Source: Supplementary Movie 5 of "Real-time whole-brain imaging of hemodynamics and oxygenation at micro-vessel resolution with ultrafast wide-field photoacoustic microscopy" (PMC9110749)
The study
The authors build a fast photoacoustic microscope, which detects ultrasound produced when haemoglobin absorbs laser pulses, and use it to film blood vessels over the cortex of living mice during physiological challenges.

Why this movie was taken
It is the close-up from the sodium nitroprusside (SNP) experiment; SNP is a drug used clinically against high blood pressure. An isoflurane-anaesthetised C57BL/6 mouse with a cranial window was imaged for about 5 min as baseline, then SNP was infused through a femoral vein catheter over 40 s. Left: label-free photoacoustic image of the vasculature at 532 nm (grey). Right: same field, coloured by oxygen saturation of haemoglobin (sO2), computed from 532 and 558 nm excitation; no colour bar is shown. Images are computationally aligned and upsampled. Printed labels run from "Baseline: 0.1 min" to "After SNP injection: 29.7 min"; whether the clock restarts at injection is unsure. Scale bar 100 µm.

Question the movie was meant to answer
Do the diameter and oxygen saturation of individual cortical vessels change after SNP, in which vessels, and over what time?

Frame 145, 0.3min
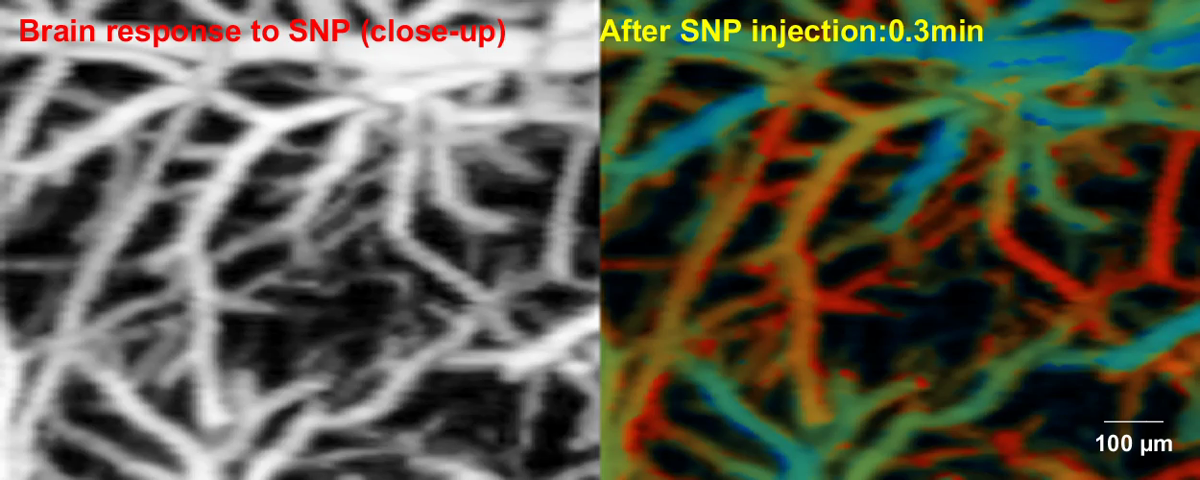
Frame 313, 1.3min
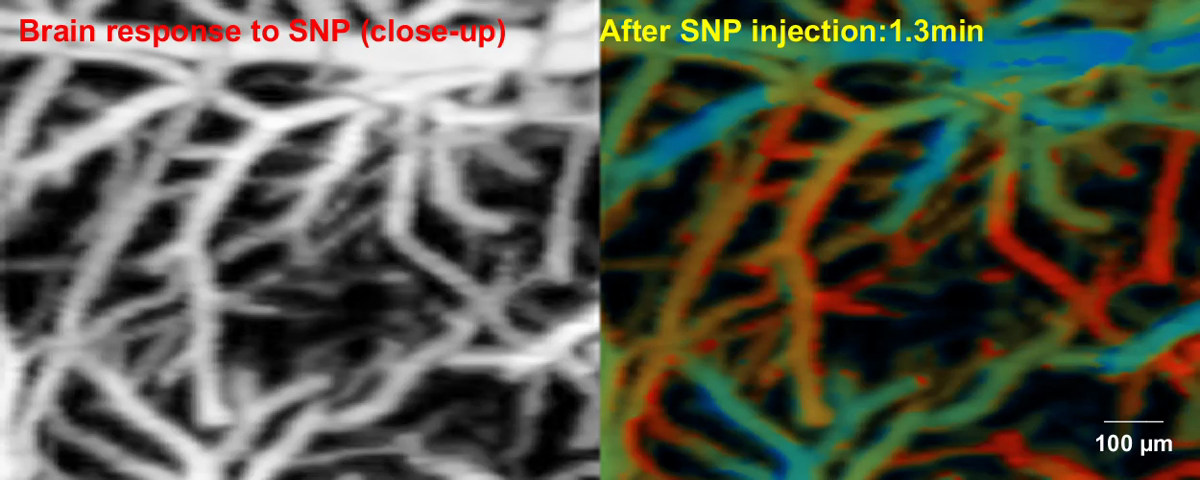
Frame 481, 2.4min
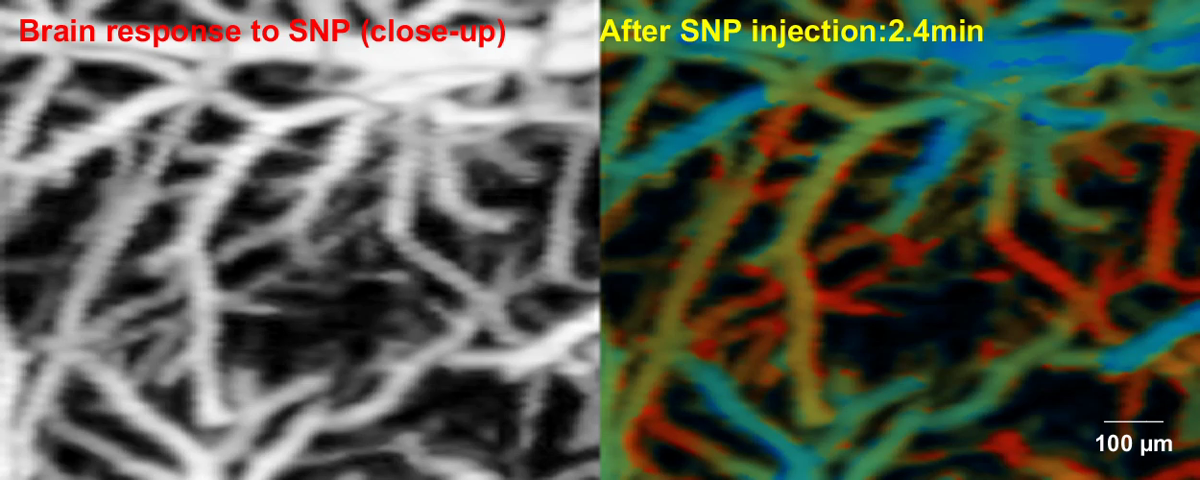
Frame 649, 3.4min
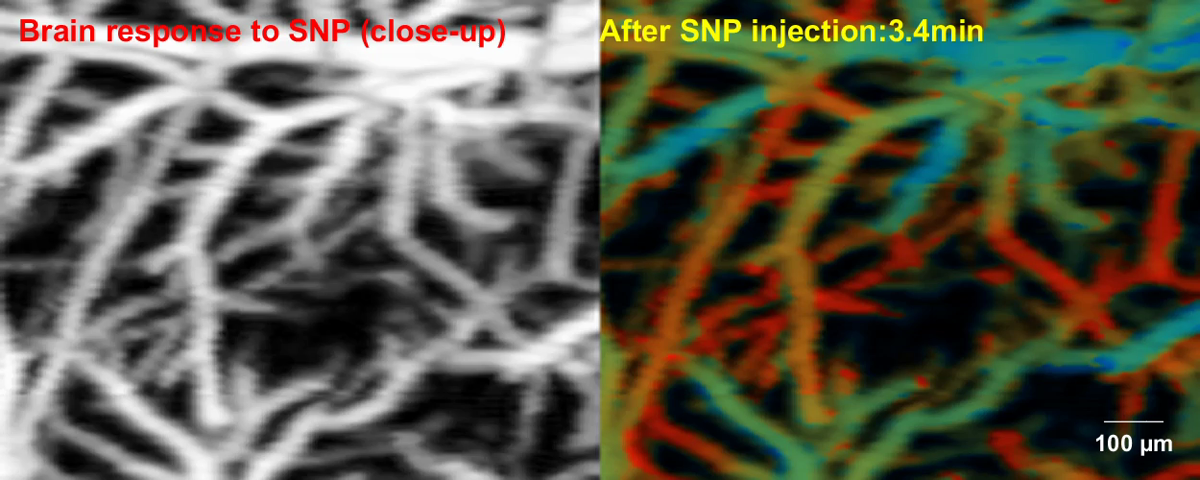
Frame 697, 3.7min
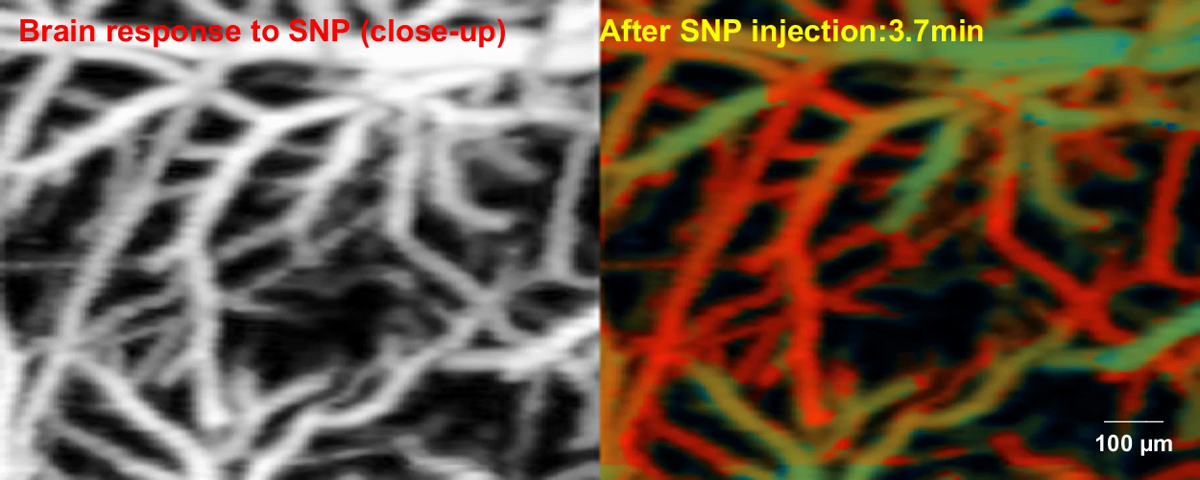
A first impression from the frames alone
Oxygen loss after SNP comes in two phases: veins fall first, better-oxygenated vessels follow later and recover earlier. Seen: the veins move to the low end of the sO2 scale by 0.3 min while the oblique and curved vessels hold. From about 1.5 min, and most at 2.5-3.2 min, both groups fall. The oblique and curved vessels are back near 3.3 min, and the veins return at about 3.7 min. Established: slower flow raises extraction and lowers venous saturation first, whereas lower arterial oxygen shifts every vessel. Inference: a flow-limited phase is followed by an added supply fault, such as depressed breathing, worse lung gas exchange, or oxygen loss along slow-flowing arterioles. The background predicts vasodilation but not this order.

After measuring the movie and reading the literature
Veins lose oxygen before arteries after nitroprusside
After a blood-pressure-lowering drug, the large veins of one mouse brain lost oxygen within about half a minute and most better-oxygenated vessels only one to two and a half minutes later, an order the paper's own graph shows; the claim that the latter recover earlier holds only for a few vessels.

The tests that would show the cause, namely flow, arterial gases, breathing, vehicle and ventilation, are absent from the movie, so the mechanism is untested. One part of the observation also came out against the first reader.

What holds is the order of onset, in one mouse. On the jet scale, four of four large close-up veins cross 2.5 baseline sd at 0.30-0.45 min. Three of four ROIs on the oblique and curved vessels cross at 1.58-2.47 min, being level (within 0.013) at 0.30-0.55 min; the fourth, an upper-left diagonal vessel, acts like a vein. In the whole-cortex movie, outside the close-up, five of five large veins cross at 0.24-0.30 and five of six presumed arteries at 1.49-2.47 min. All measured arteries then fall deeply at 2.46-3.23 min.

What does not hold generally is earlier recovery. In the close-up three of four oblique or curved ROIs return at 3.27-3.51 min and the large veins at 3.57-3.71. Outside it only one of six arteries returns early. A lead of 0-2 acquired frames also occurs after plain hypoxia, so recovery order is weak evidence. Nor are there two clean classes: five of five smaller veins cross late, though they had begun to sag.

Flicker is shared by all vessels and cannot give a large-vein fall with level arteries; early points lie several sd off its line for the large mid vein, less clearly for small veins. In hypoxia, three of three cycles, arteries and veins begin within one frame, which argues that the first nitroprusside phase is not simply low supply. That it is slow flow with greater extraction is inference.

The second fall is arterial-weighted, so less oxygenated arterial blood is plausible. The nearest independent paper opened, on nitroprusside hypotension in pigs, found arterial PO2 nearly halved and venous admixture raised. Oxygen loss along slow arterioles remains a serious rival, and some arteries outside the close-up sag early as it predicts. Large veins are clipped in this phase.

The source largely contains the finding. Fig. 4k, a mean over three mice, shows the venous shoulder, shared minimum and arterial lead; the text names both extraction and lung exchange. It does not state the sequence. Its minimum is earlier than the images here. Fig. S7 could be read only as a caption.

Verdict: veins-first confirmed in one animal, earlier arterial recovery not general, interpretation plausible but untested, and already plotted in the source. Low interest.

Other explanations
1. One continuous flow deficit, with oxygen lost along slow arterioles and no lung or breathing fault (about 0.25). For: graded order; several arteries sag slightly early; most arteries outside the close-up recover with the veins. Against: strongly arterial-weighted second fall; arterial PO2 falls in pigs under the drug. Not excluded.

2. Irregular or depressed breathing as the supply fault (a sub-case of the main account, about a third of it). For: arterial swings up to 0.23-0.27 in about 3.4 s of clock time, beyond any baseline step (0.13 over 9 s). Against: baseline steps are sampled more coarsely; no breathing record; aligned frames carry no usable motion.

3. Laser-energy or Raman-ratio drift as whole cause (about 0.1; certain as added noise). For: common-mode flicker, abrupt shared steps, late correlation with 532 nm intensity (r -0.58 to -0.70; baseline r 0.00 to -0.54). Against: early venous fall with 3 of 4 close-up arterial ROIs level; Fig. 4k over three mice.

4. Colour clipping, nonlinear scale or signal threshold making the lag (about 0.15). For: trunk 79-98% clipped in troughs; small red vessels near the upper limit; smaller veins with larger baseline sd cross late. Against: oblique and curved vessels stay inside the scale; hypoxia on the same kind of scale shows no lag of more than 1 frame; Fig. 4k runs below the floor.

5. Haemodilution or methaemoglobin: unlikely, not tested directly; regional 532 nm signal falls about 5% in the trough and colour returns within 4 min.

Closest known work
PMC9110749 (source, opened): same experiment; Fig. 4k already plots the order and the text gives both mechanisms. Left as new: only the statement of the sequence per vessel, its grading, and the exceptions.
PMC13494080 (opened): nearest independent paper. Pigs, nitroprusside hypotension; PaO2 and SvO2 fall and venous admixture rises, attributed largely to inhibited hypoxic pulmonary vasoconstriction. Differs: controlled ventilation, mixed venous blood, one time point, no cortical vessels and no order.
PMC5283654 (not opened, abstract opening only): cerebral venous saturation and flow at graded hypotension in piglets.
PMC11778705 (not opened, abstract opening only): intrathecal SNP and cortical oxygen in pigs.
PMC6735377 (not opened, abstract opening only): SNP responses of cerebral and skin blood flow and oxygen in diabetic mice.
Seven searches showed no other vessel-resolved cortical time course after intravenous nitroprusside.

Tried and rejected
Earlier arterial recovery as a general rule: came out against (1 of 6 arteries outside the close-up). Two clean vessel classes: rejected (small veins cross late; A_obl_up and A_right early). Flicker alone: rejected for the early fall of large veins, weaker against small veins. Clipping alone: order survives in part in lower veins, graded. Threshold choice: 2, 2.5, 3 sd and 10% and 15% sO2 rules; large veins lead under all as a group, but with 15% two of four close-up large veins cross only at 1.39-1.43 min because of the partial rebound. Motion: no residual shift, uninformative in an aligned movie. Positive control for falling together: hypoxia, 3 of 3 cycles. Opening Fig. S7: failed twice.

